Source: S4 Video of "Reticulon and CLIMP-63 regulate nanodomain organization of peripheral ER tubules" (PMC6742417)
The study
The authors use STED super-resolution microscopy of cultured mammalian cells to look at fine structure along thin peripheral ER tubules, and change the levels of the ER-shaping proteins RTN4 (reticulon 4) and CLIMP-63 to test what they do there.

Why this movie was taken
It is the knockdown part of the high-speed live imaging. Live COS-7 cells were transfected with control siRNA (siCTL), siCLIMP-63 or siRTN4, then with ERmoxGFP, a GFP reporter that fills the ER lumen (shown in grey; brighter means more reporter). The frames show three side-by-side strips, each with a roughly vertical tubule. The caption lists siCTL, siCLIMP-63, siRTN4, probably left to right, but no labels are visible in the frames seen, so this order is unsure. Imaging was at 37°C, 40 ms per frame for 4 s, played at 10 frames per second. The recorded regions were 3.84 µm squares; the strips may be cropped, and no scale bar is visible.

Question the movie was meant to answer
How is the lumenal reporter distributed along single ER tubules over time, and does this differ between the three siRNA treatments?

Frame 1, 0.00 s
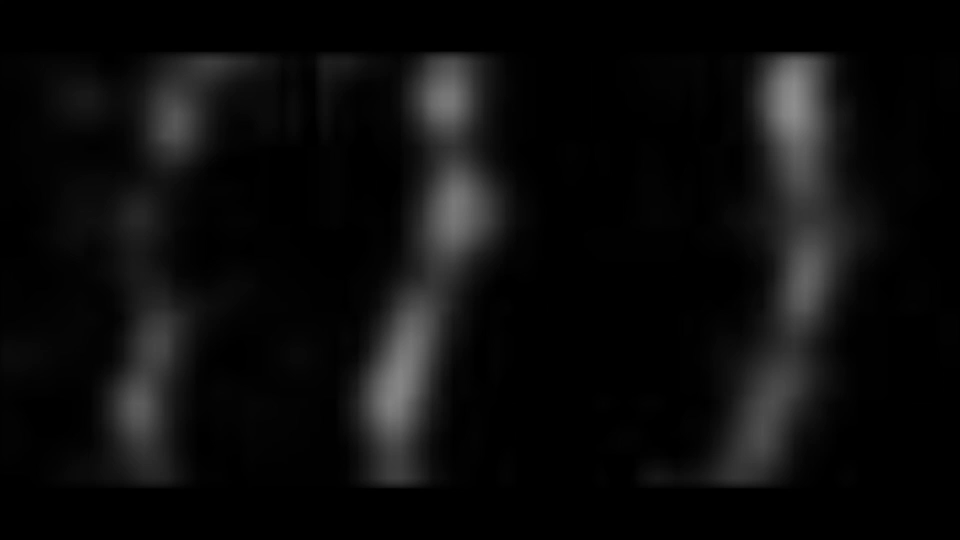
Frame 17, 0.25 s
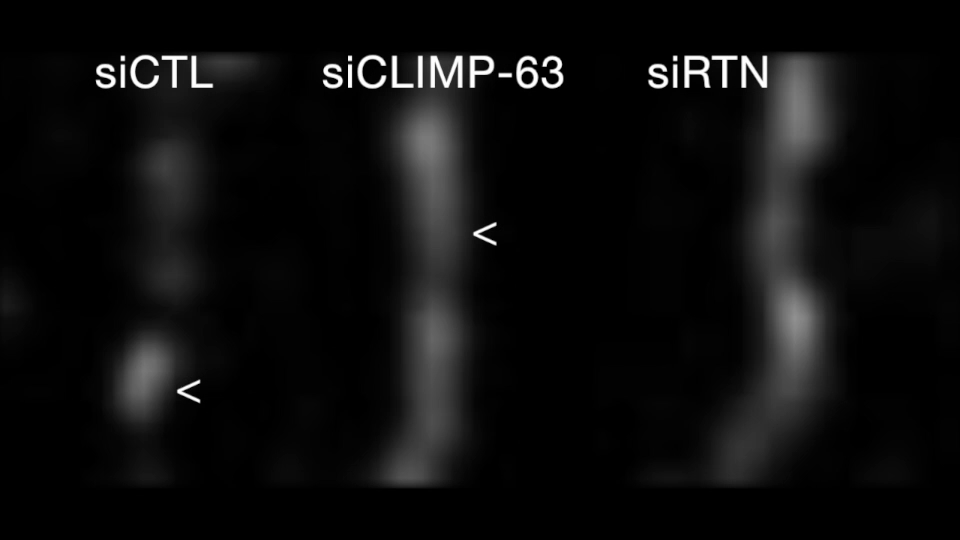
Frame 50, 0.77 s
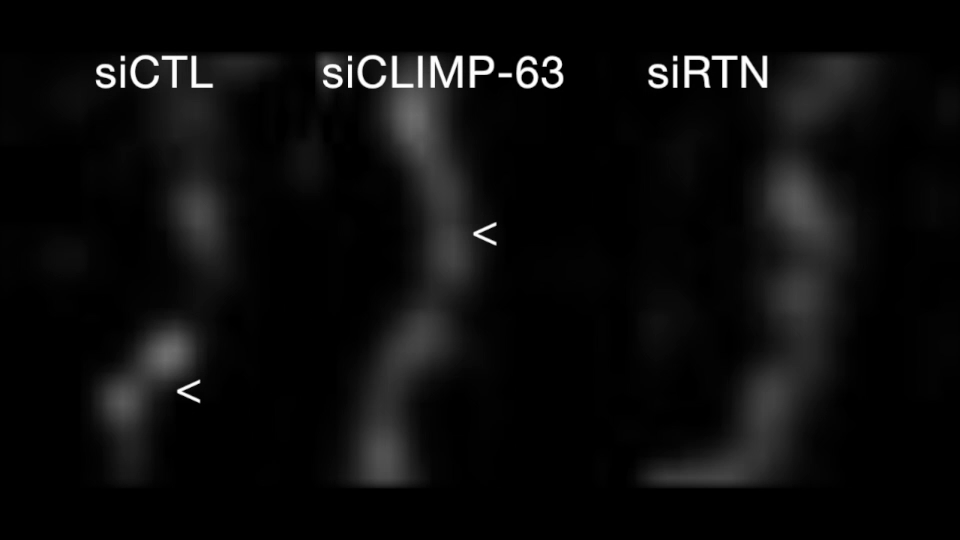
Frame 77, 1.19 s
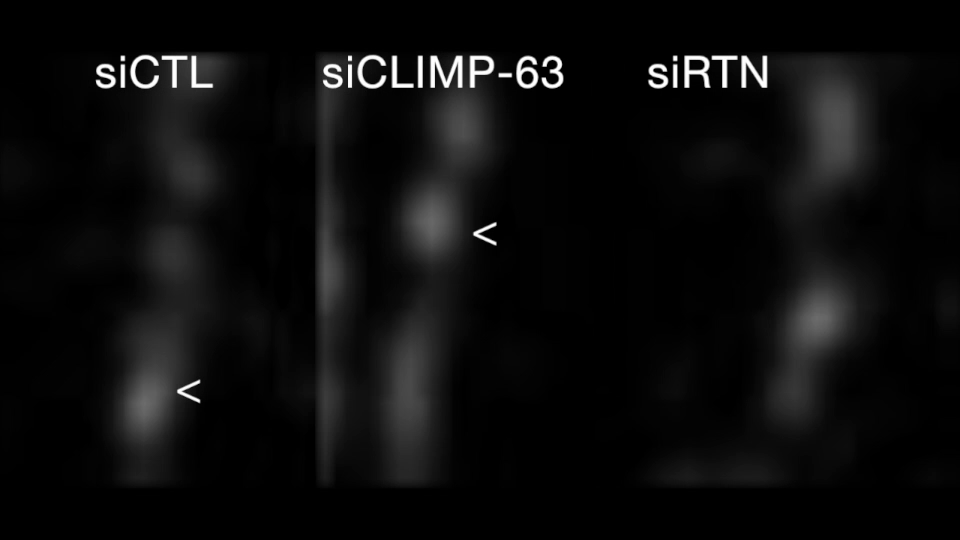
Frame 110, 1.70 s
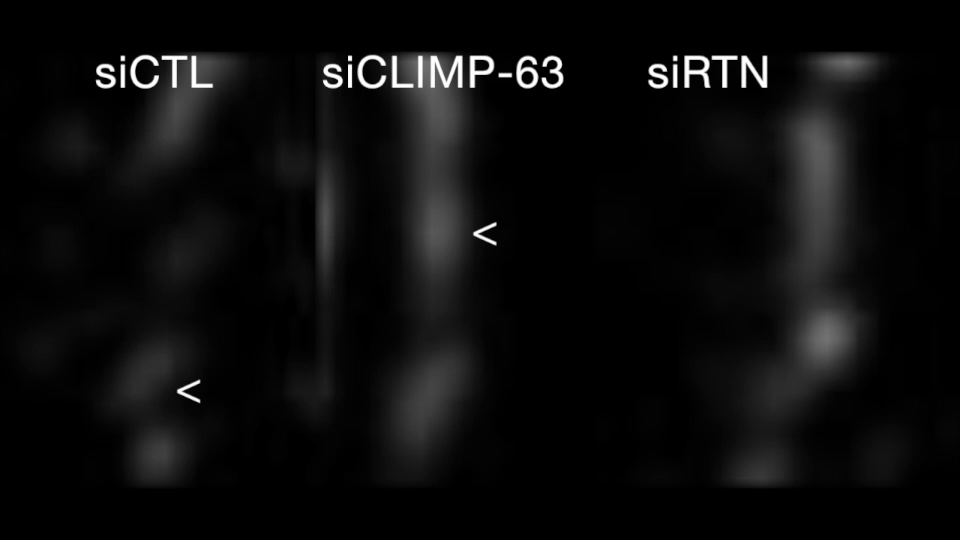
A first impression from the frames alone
RTN4 knockdown leaves beading intact but weakens its memory of place. Seen: the siRTN tubule beads as strongly as the others (2.73, 3.08, 3.34 and 3.86 s), but its beads appear at different positions. The time-averaged pattern explains about 14% of its variation, against 22% in control and 38% in siCLIMP-63 (earlier notes). It is also the only tubule without an arrowhead. Inference: RTN4 may not create the swellings so much as fix where they sit, for example as slowly diffusing patches that keep necks in place. Beading could then be a general property of the tube, with RTN4 supplying position. One tubule per treatment, stronger sideways motion in this strip and different brightness could give the same ranking.

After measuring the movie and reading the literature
RTN4 loss blurs bead positions; beads mostly noise
In the one ER tubule filmed here without the shaping protein RTN4, bright spots have almost no fixed places, as the authors already reported, but the beads in each single image look largely like photon noise and so cannot show that real beading is intact.

The first reader made two claims: RTN4 knockdown leaves lumenal beading intact, and it weakens where beads sit. There is one siRTN tubule, so nothing here extends beyond it, and no raw photon counts or fixed repeat scans exist to settle the noise question.

Position: confirmed in 1 of 1 siRTN tubule. The time-averaged pattern explains 6% of its variance against 26% in both siCTL and siCLIMP-63, and its profile agrees poorly between movie halves (0.28 against 0.87 and 0.90). Tracing the tubule gives siRTN the same rank, sideways motion is no larger than in control, and swapping noise levels still leaves it lowest. Two facts weaken this. Much of the control value is one site beside the arrowhead, and the upper half of the siCLIMP-63 tubule is as featureless as siRTN. In S3 Video, RTN4a overexpression (76%), control (27%) and CLIMP-63 overexpression (4%) fit the authors' scheme, one tubule each.

This is the authors' own result. Fig 6B plots a lower coefficient of variation after siRTN4, from 20-50 tubules per condition, and the text says stable accumulation is no longer observed. Arrows mark stable sites, hence no siRTN arrow.

Intact beading: not supported. Single siRTN images do show beads as deep as in the other strips. But in 6 of 6 tubules residual variance grows about in proportion to brightness, neighbouring images share little pattern (correlation 0.04-0.17), and bead size is the same in all treatments and close to that of empty background. The lag test would have seen patterns carrying half the variance for one frame or more. About 84% of siRTN variance is uncorrelated between images, and averaged contrast is the lowest of the three knockdown strips. Fig 2C shows siRTN4 lengthening maxima and lowering their contrast in HT-1080 cells.

Evidence against a pure-noise reading: real drops are deeper than in the fitted noise model in 6 of 6; a slow 40-120 ms component exceeds chance in 4 of 6; siRTN fluctuates more than other strips at matched brightness; and my deconvolution simulation matched drop depth but made beads less than half as wide. Rearrangement faster than one frame is therefore a live rival (about 20%).

Seen: weak fixed sites in this siRTN tubule, and noise-like statistics of single-image beads. Inferred: that noise causes most of them (about 70%). Untested: mechanism, and any separation of bead formation from bead position by RTN4. The nearest paper is the source itself, and no new biology remains beyond it.

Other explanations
A. RTN4 sets bead position but not bead formation (first reader). For: static SD 0.083 in siRTN v 0.235 siCTL with similar single-frame contrast; 40-120 ms part largest of the three (SD 0.118 v 0.066, 0.089); fluctuation per brightness largest. Against: single-frame contrast is largely noise-like; averaged contrast is lowest; Fig 2C shows longer maxima (about 130 to 230 nm) and lower maxima-to-minima differential (about 60 to 42%) after siRTN4 in HT-1080. About 7%.
B. Real rearrangement faster than 40 ms. For: would also look uncorrelated; real drops exceed simulated noise in 6 of 6; my deconvolution model gives beads that are too small, while a simulated fast real pattern gives half-width 28 px and 2.1 beads (but that size was my input). Against: variance proportional to mean; background speckle of the same size. Not excluded, about 20%.
C. Brightness or noise alone lowers siRTN persistence. For: siCLIMP-63's static part with siRTN's noise falls to 0.145. Against: siRTN's static part with siCLIMP-63's noise is still 0.095. Partial contribution; about 10% as the whole.
D. Sideways motion: largely removed by width integration and larger in siCTL. Under 5%.
E. Display-tubule choice: 1 per treatment, while Fig 6Bd distributions overlap widely (medians about 0.39 v 0.32). Likely inflates the difference.
F. Axial sliding: alignment raises explained variance in a noise-only model too (siRTN real 0.04 to 0.38, model 0.27; siCTL 0.20 to 0.62 v 0.47; siCLIMP-63 0.29 to 0.57 v 0.47). The real gain is larger in 3 of 3, so some sliding is possible.

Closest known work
Nearest, opened: PMC6742417 (source). Same movie, same positional effect and reading (RTN4 stabilises sites); it differs in reporting that siRTN4 also weakens bead contrast in separate HT-1080 images. Nothing biological is left as new; the only addition is a noise check of the 40 ms beads. Also opened in passages: PMC10373298 (local RTN4 density follows ER curvature; knockout widens tubules from 94 to 119 nm; no bead position over time); PMC6314542 (live STED of ER, nanoholes, simulated Poisson noise; no RTN4 bead persistence found); PMC11643642 (tubule pinching judged inadequate for lumenal transport; cites the source); PMC11935122 (denoising low-light ER STED, adjacent-frame similarity v detector noise; no RTN4 test found). Abstract only: PMC6876568 (reticulon-driven constriction and fission).

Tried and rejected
Axial registration as a correction: noise alone gives much of the gain. Peak-to-trough drop as a bead measure: largely noise-like. Lateral motion as cause. Lateral ridge jitter as an independent noise test: lag correlation 0.13-0.64, so partly real or persistent and not decisive. 2D deconvolution model: matches drops, fails on bead size and number. Saturation about 0.02% of pixels, no near-identical repeats among distinct images. Brightness drift (siRTN x1.18, siCLIMP-63 x1.28) removed by per-frame normalising. Positive controls: RTN4a overexpression 0.76 for persistence; injected patterns for the lag test.

